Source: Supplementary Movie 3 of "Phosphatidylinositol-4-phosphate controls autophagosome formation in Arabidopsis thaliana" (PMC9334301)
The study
The authors use inhibitors and mutants that affect the synthesis of a membrane lipid, phosphatidylinositol-4-phosphate (PI4P), and test what this does to autophagy in seedling roots. Autophagy is induced by moving seedlings to liquid medium without nitrogen and carbon (-NC), in darkness.

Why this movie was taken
It is one of three films made to check the condition of living root cells under the treatments used; the other two show nutrient-rich medium and -NC with the solvent DMSO. Here, roots expressing GFP-ATG8a were kept for 30 min in -NC with 60 µM PAO (phenylarsine oxide), an inhibitor of PI4-kinases, then stained with propidium iodide. GFP-ATG8a (green) marks the autophagy protein ATG8a, which can be in the cytosol or on autophagy membranes, where it appears as puncta. Propidium iodide (the other colour, magenta) is a dye used to check cell integrity. Single-panel confocal view of the root; 30 frames over 145 s, about 5 s apart. No clock is printed. Scale bar 10 µm.

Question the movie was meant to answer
After this treatment, how do the cytoplasm and the GFP-ATG8a signal behave over time, and where is the propidium iodide?

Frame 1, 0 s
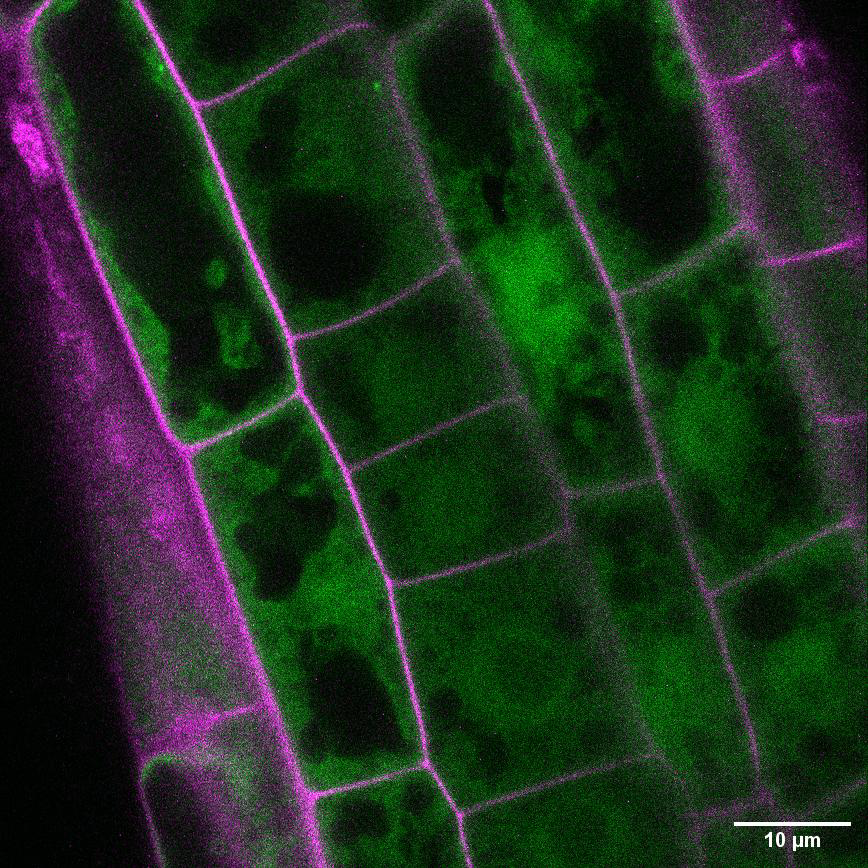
These are living root cells whose cytoplasm surrounds vacuoles, small and several in some cells and one large vacuole in others. When nitrogen and carbon run out, plant cells normally turn on autophagy: ATG8 is attached to phosphatidylethanolamine on a growing membrane, which closes around cytoplasm and delivers it to the vacuole for recycling. GFP-ATG8a would then gather from the cytosol into puncta. PAO blocks the PI4-kinases that make PI4P, testing whether this step needs the lipid. PAO also binds vicinal thiols in other proteins, so cell health must be checked.

After 30 min, GFP-ATG8a is mostly diffuse through the cytoplasm, with broad brighter areas that are probably nuclei and the cytoplasm around them. Only two small puncta clearly stand out: one about 0.5 µm across beside the side wall of an inner cell, the other in the cortical cytoplasm of the upper outer cell. The DMSO film shows about 30 in a field of similar size, so the scarcity here fits a PAO effect, although those cells are longer and more vacuolate. The vacuole lumens are dark, and cytoplasm crosses or projects into some of them, including the ring-like profiles in the upper outer cell.

Propidium iodide outlines the walls and is kept out of the inner cells, so their plasma membranes are still a barrier. The haze along both flanks is probably walls of the outermost layer cut at a glancing angle. A compact, strongly stained body a few micrometres long lies in a GFP-poor stretch of that layer and could be the remains of a dead cell or surface debris. Whether the cytoplasm still streams, one frame cannot say.

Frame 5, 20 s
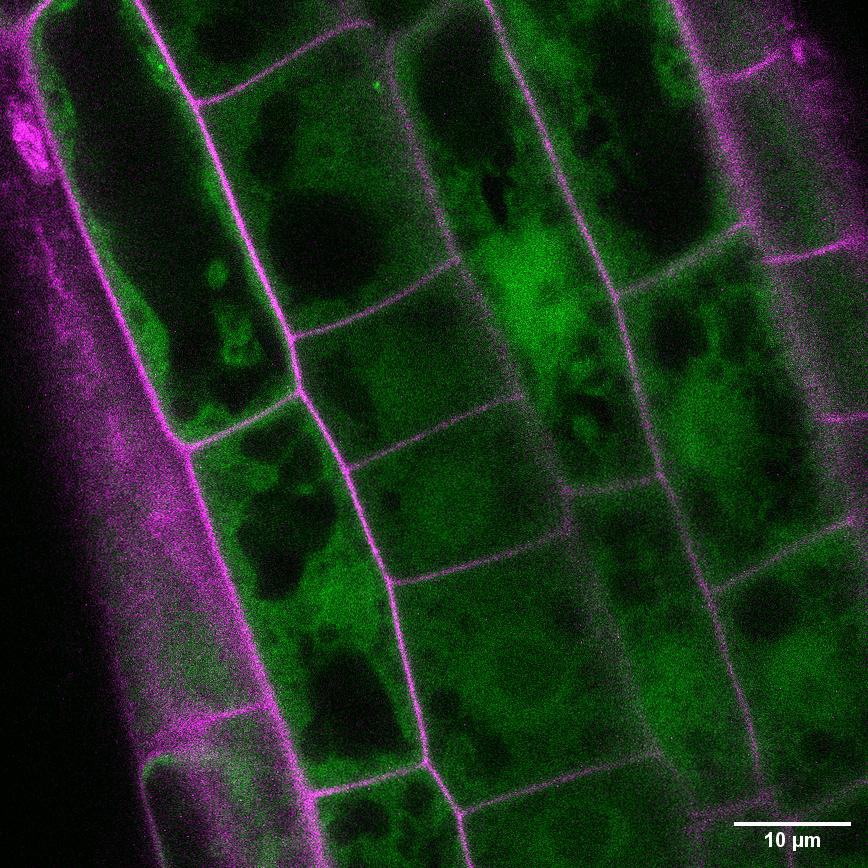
The cytoplasm moves only slightly, with no streaming in this plane. The clearest change is in the brightest cell, where a rounded projection of cytoplasm about 2.4 by 1.5 µm stands in the lower vacuole: it keeps its general form, while the dark lumen beside it widens from about 3.5 to 4.5 µm² and a small dark profile at its tip begins to fade. This is probably a fold of cytoplasm, bounded by the tonoplast, moving a little through the optical section. Such tonoplast movement in root epidermis depends on actin (PMC12583038), but passive drift of a flexible membrane, or of the section itself, could produce a change this small. The ring-like profiles in the upper outer cell keep their shape and shift by a fraction of a micrometre, much as the root does. Large vacuoles keep their outlines.

GFP-ATG8a stays diffuse and no new puncta clearly form. The two small puncta hardly move, so they may be tethered or lie in quiet cortical cytoplasm. Twenty seconds is short against the minutes an autophagosome usually takes to form, so this does not yet show a block.

Propidium iodide has not spread into the inner cells, whose plasma membranes still hold.

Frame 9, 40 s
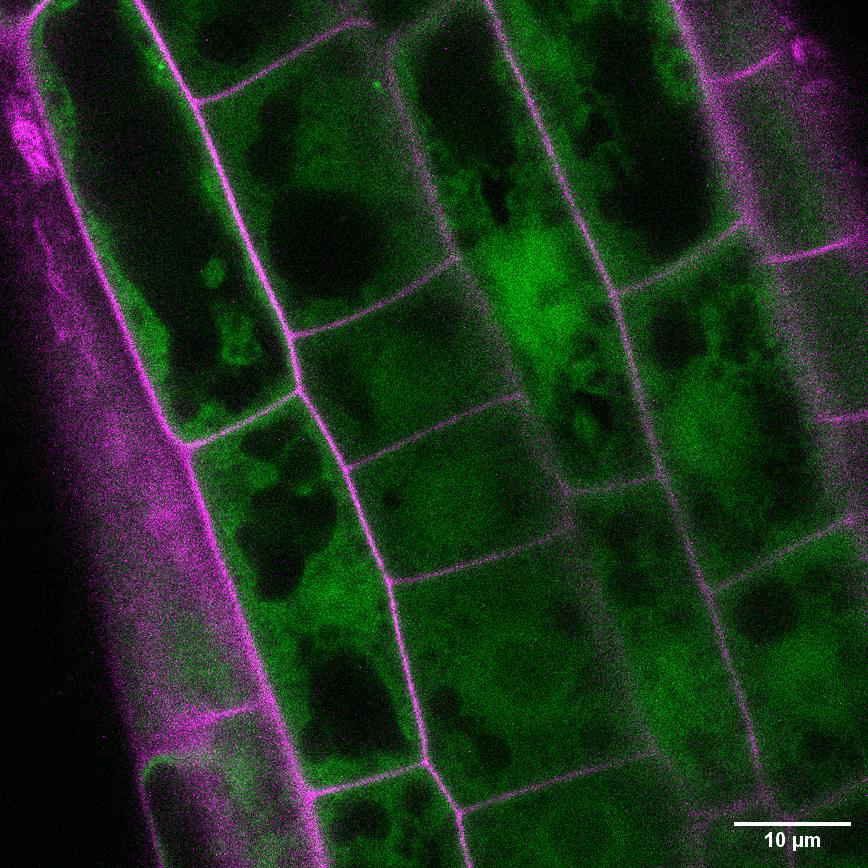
The cytoplasm remains nearly still, apart from the fold in the brightest cell. There, the projection into the lower vacuole tapers at its lower end into a fine strand that reaches towards the cytoplasm below, and the dark lumen beside it widens a little more. The strand favours a fold of cytoplasm that is still attached, rather than a free body in the lumen. The ring-like and rounded profiles in the upper outer cell keep their shape and move by no more than the root's own slight drift. The outer cell below keeps its lobed vacuole and the cytoplasmic bridges between lobes. A slack, unsupported tonoplast might be expected to drift or round up, so something probably holds these folds in place, perhaps cytoskeleton, though 20 s is short. Over the same time in the nutrient-rich film, strands and vacuole edges shift several times more, so weak movement is not simply normal for such cells.

GFP-ATG8a remains diffuse. The same two puncta persist almost in place and no new ones clearly appear.

Propidium iodide still stays out of the inner cells. Part of the hazy outer layer retains diffuse GFP-ATG8a, which favours walls cut at a glancing angle there; the GFP-poor stretch above could still be damaged.

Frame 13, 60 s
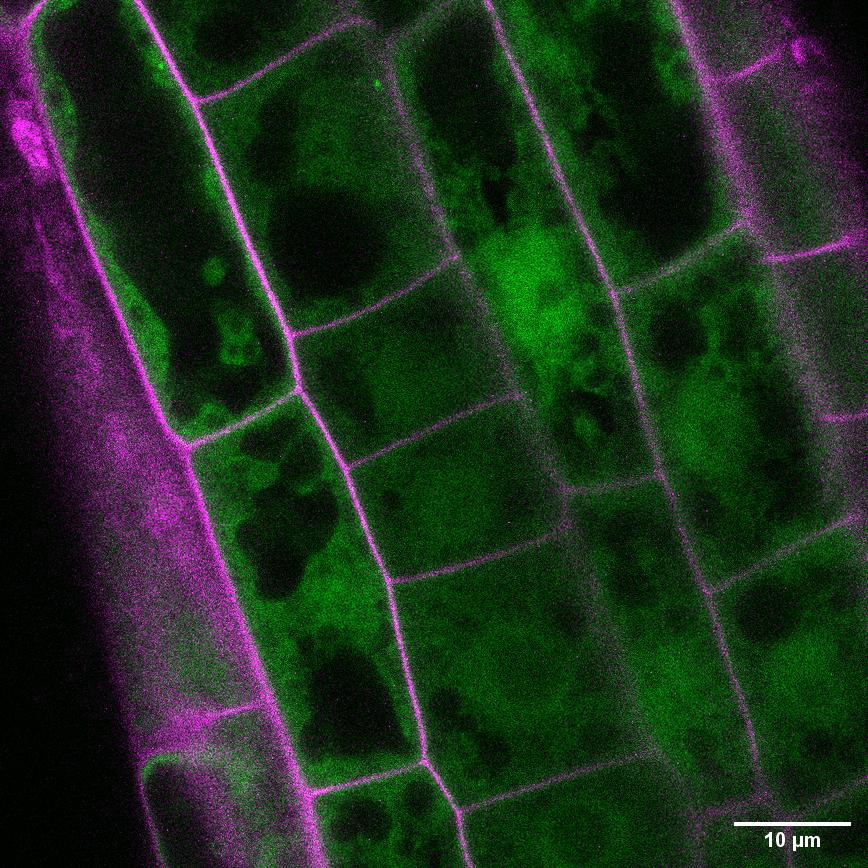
The cytoplasm is now almost still in every cell in view. In the brightest cell, the projection into the lower vacuole keeps its rounded, tapering form, and its change over these 20 s is close to image noise. The small vacuole profiles between the bright, probably perinuclear cytoplasm and the lower vacuole alter slightly, a drawn-out one becoming rounder. A tubule or fold of tonoplast sliding slowly through the optical section would look like this, so it need not mean that vacuoles fuse or divide.

The two outer cells change just as little: the lobed vacuole keeps its cytoplasmic bridges, and the ring-like profiles above it barely change. Neighbouring cells of different vacuole form are thus similarly quiet, which points to a general slowing rather than to one inactive cell. Loss of PI4P, an effect of PAO on actin or on energy supply, or starvation itself could all contribute; the film does not separate them, although the starved DMSO cells do stream.

GFP-ATG8a remains diffuse. The same two puncta persist in place, and no new ones clearly form. Propidium iodide stays at the walls of the inner cells, and the outer haze neither spreads inward nor clearly intensifies, so there is no sign of progressive membrane failure over this minute.

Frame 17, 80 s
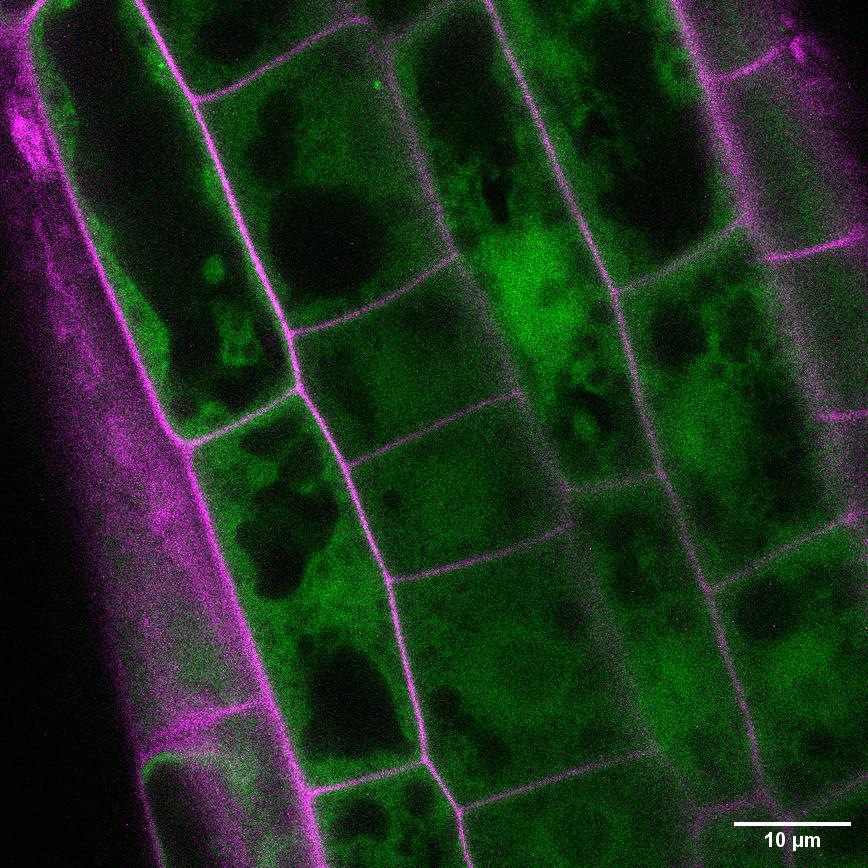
The cytoplasm stays almost still, and nothing clearly reorganises in this interval. In the brightest cell, the projection into the lower vacuole keeps its form, as do the fine strands at the edge of the large vacuole in the neighbouring cell and the ring-like profiles in the upper outer cell. The lobed vacuole in the outer cell below also holds its outline. The root slides a further 0.1-0.2 µm along its length, mostly at 65-75 s, and this accounts for much of the slight change seen. Vacuoles held this steadily show that turgid, compartmented cells persist, but also that little cytoskeletal transport is reshaping them.

GFP-ATG8a remains diffuse, and the same two puncta stay in place with no clear additions. Their persistence for 80 s suggests stable structures, but not whether they are autophagosomes or immobile aggregates.

Propidium iodide still stops at the inner cells' walls, so their plasma membranes remain intact.

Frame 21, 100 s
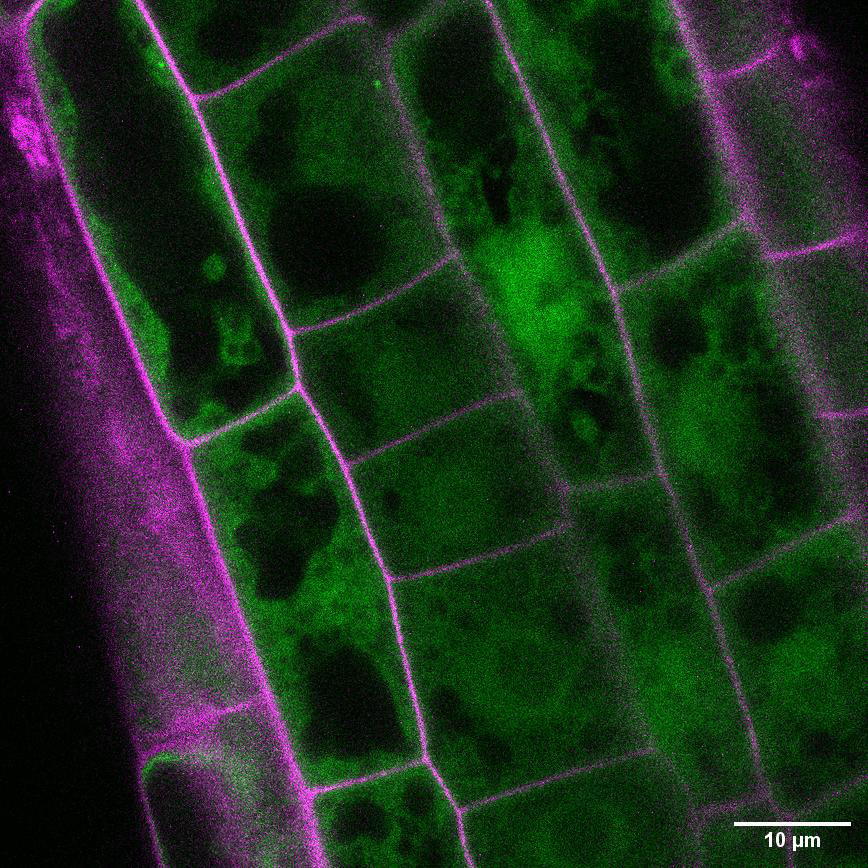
The cytoplasm remains nearly immobile. In the brightest cell, the projection into the lower vacuole keeps a rounded form about 2.4 µm long, still tapering towards the cytoplasm below, so it remains best read as an attached fold of tonoplast around cytoplasm and not as an autophagic body released into the lumen. A small dark profile beside the vacuoles just above it becomes a little clearer, probably a small vacuole coming slowly into the section. The strands beside the large vacuole in the neighbouring cell do not visibly shift.

The outer cells stay quiet too: the lobed vacuole keeps its outline and bridges, and the ring-like profiles above it change little. Such stable folds argue against general vacuole collapse, but are not a sign of normal motility: in both the nutrient-rich and DMSO films, strands reshape visibly over a comparable time.

GFP-ATG8a remains diffuse. The same two puncta persist in place, with no clear additions after 100 s, still short for judging autophagosome formation. Propidium iodide remains outside the inner cells, so their plasma membranes still hold.

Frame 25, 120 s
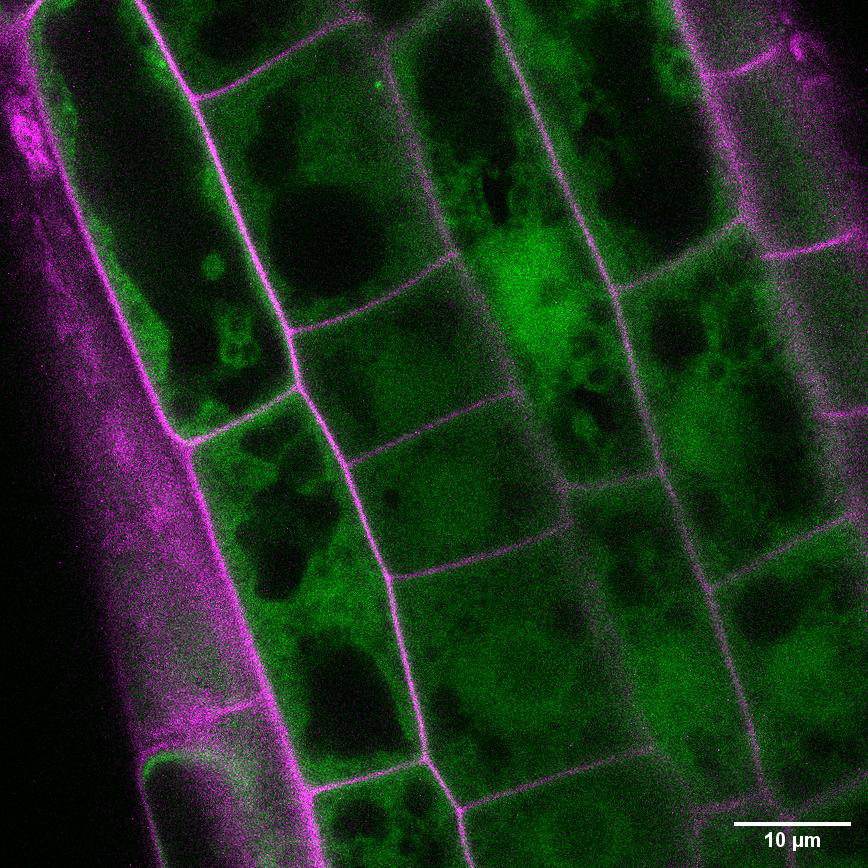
The cytoplasm still shows no streaming and no clear local burst of movement. In the outer cell with the lobed vacuole, the rounded tongue of cytoplasm at the upper end and the main vacuole outline both hold. In the brightest cell, the projection into the lower vacuole keeps its tapering shape, and the small vacuole profiles above it hold their arrangement.

What does change is the outermost layer: its diffuse GFP-ATG8a weakens by roughly 7% in the lower part, while propidium iodide there rises slightly and the root slips by about 0.1 µm. GFP-ATG8a in the inner cells does not fall in step, so this is probably the optical section moving from outer cytoplasm towards wall, and not bleaching or leakage.

GFP-ATG8a stays diffuse. Both puncta persist, the one beside the side wall of the inner cell and the one in the cortical cytoplasm of the upper outer cell, and no new ones clearly form. Propidium iodide remains outside the inner cells.

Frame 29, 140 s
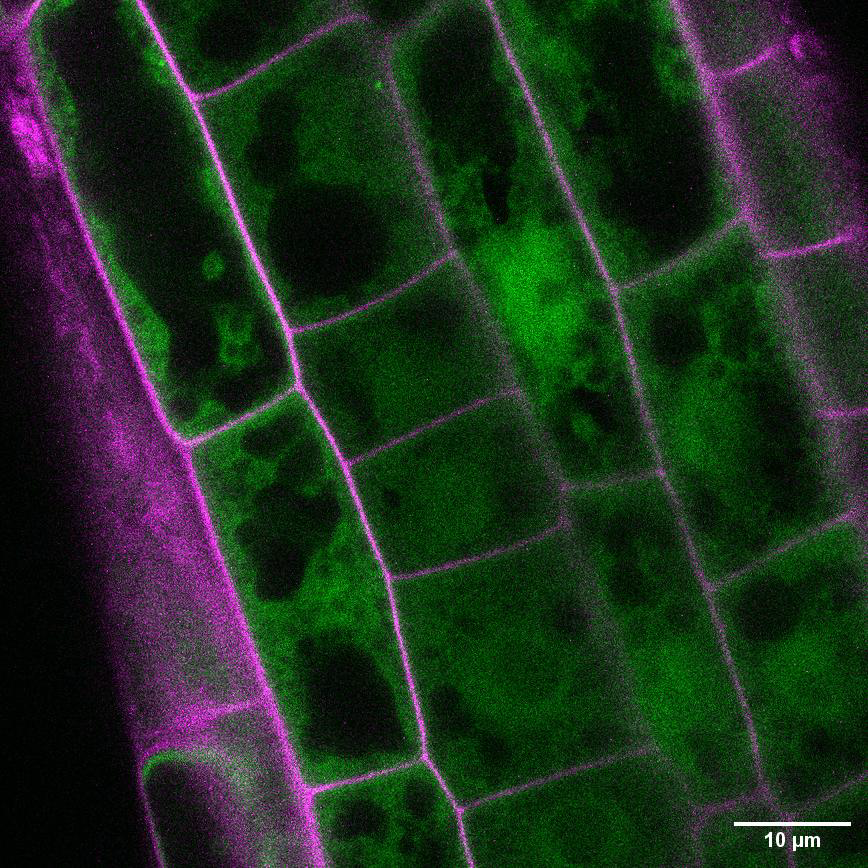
The cytoplasm stays almost still to the end of this interval, and the cells keep their compartments. In the brightest cell, the projection into the lower vacuole remains tapered and joined towards the cytoplasm below, again favouring an attached fold. In the outer cell with the lobed vacuole, the tongue of cytoplasm slims very slightly and a few dark profiles about 1-2 µm across, in the cytoplasm between the two large lumens, become clearer. At least one of these has been there from the start; they are probably small vacuoles or plastids that exclude GFP-ATG8a, coming slowly into focus. The outermost layer continues to lose a little GFP-ATG8a signal, as expected if the section keeps drifting.

GFP-ATG8a stays diffuse. Both puncta persist and no new ones clearly form. Propidium iodide remains outside the inner cells. These cells therefore stay intact but move little, whereas starved cells in DMSO stream and carry many puncta. Gross cell death does not explain the sparse puncta, yet a general slowing of the cytoplasm could contribute, and a specific PI4P effect needs the mutants.

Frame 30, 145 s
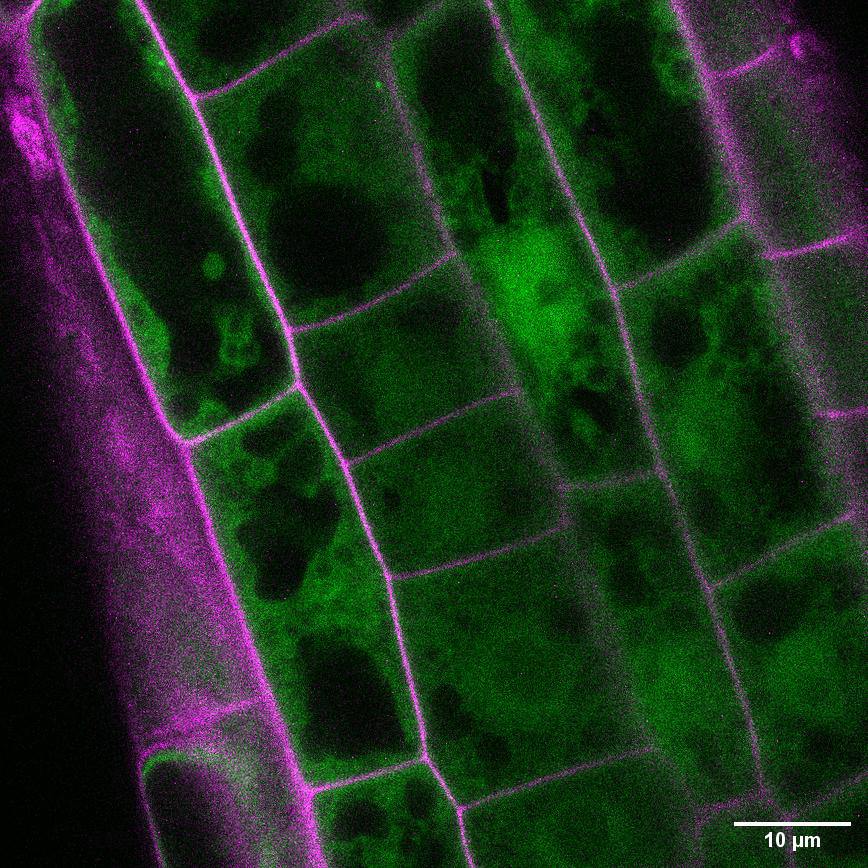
The cytoplasm makes no clear movement in this last 5 s. The lobed vacuole of the outer cell, the dark profiles in the cytoplasm beside it, the projection in the brightest cell and the small vacuoles just above it all keep their form, so the cells end the film in much the same arrangement as they began. The small rings of cytoplasm around dark centres are more likely cytoplasm around small vacuoles or organelles than autophagosomes, since they are 1 µm or more across and do not enrich GFP-ATG8a as the puncta do.

GFP-ATG8a ends as it began, mostly diffuse with the same two puncta. Propidium iodide remains outside the inner cells, so they are still intact after about 30 min in PAO, although their low motility means that subtler toxicity cannot be ruled out.

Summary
In plant cells short of nitrogen and carbon, ATG8 normally moves from the cytosol onto growing autophagosome membranes, which close around cytoplasm and deliver it to the vacuole. PAO inhibits the PI4-kinases that make PI4P; in other Arabidopsis work, 30 min at half this dose released a PI4P sensor from the plasma membrane (PMC8774046). These roots test whether autophagy needs the lipid, provided the cells remain healthy.

From 0 to 145 s, GFP-ATG8a stays mostly diffuse in cytoplasm surrounding dark vacuoles. Two small puncta persist at nearly fixed positions and no new ones clearly form. The cytoplasm is almost still. The clearest movement is in the brightest cell, where a projection of cytoplasm in the lower vacuole, and the lumen around it, change a little over 0-40 s and then hold; a strand joins the projection towards the cytoplasm below. Elsewhere, vacuole outlines and ring-like profiles change very slowly, and much of this fits the root sliding by about 0.6 µm and the optical section drifting. Propidium iodide stays at the inner cells' walls throughout.

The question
The movie answers its descriptive question clearly for this plane. The cytoplasm shows no streaming and only slight local movement (0 to 145 s). GFP-ATG8a remains diffuse with two lasting puncta. Propidium iodide marks walls and stays out of the inner cells in every frame, so they are intact; the hazy outer layer is mostly walls cut at a glancing angle, but a compact stained body in its GFP-poor part could be a dead cell or debris.

The other two films give the comparison. Over 120 s, the GFP pattern of each film, once aligned for drift, keeps a correlation of about 0.78 here, 0.49 in nutrient-rich medium and 0.29 in -NC with DMSO, where 26-40 bright puncta are present per frame against two lasting ones here. PAO therefore goes with fewer puncta and slower cytoplasm, without gross membrane failure. The limits are one film per condition, and longer, more vacuolate cells in the DMSO film. The authors also report that PAO-treated seedlings recover. A specific role for PI4P still needs the mutants, because slowed cytoplasm is itself a second effect of the drug.

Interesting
1. Cytoplasmic movement is low in all cells in view, not in one. Tonoplast movement in root epidermis needs actin (PMC12583038), so PAO could act through phosphoinositides on actin, through thiols or through energy supply. I am fairly sure of the slowing, not its cause. An actin marker and ATP sensor under PAO, compared with PI4-kinase mutants, would separate these.

2. The two puncta hardly move for 145 s. They could be stalled autophagic structures, tethered autophagosomes or aggregates, or simply share the general stillness. Their persistence is fairly certain, their identity unknown. Co-imaging ATG5 or NBR1, a lipidation-defective GFP-ATG8a, and electron microscopy could separate these.

3. Ring-like cytoplasmic profiles lie within the large vacuole of the upper outer cell and persist throughout. They resemble tonoplast "bulbs", which are usually highly dynamic (PMC4411111), whereas these barely move. They could be ordinary folds held still, or induced by starvation or PAO. I am moderately sure that they are folds. A tonoplast marker in z-stacks would show attachment, and counts across the three conditions would test induction.

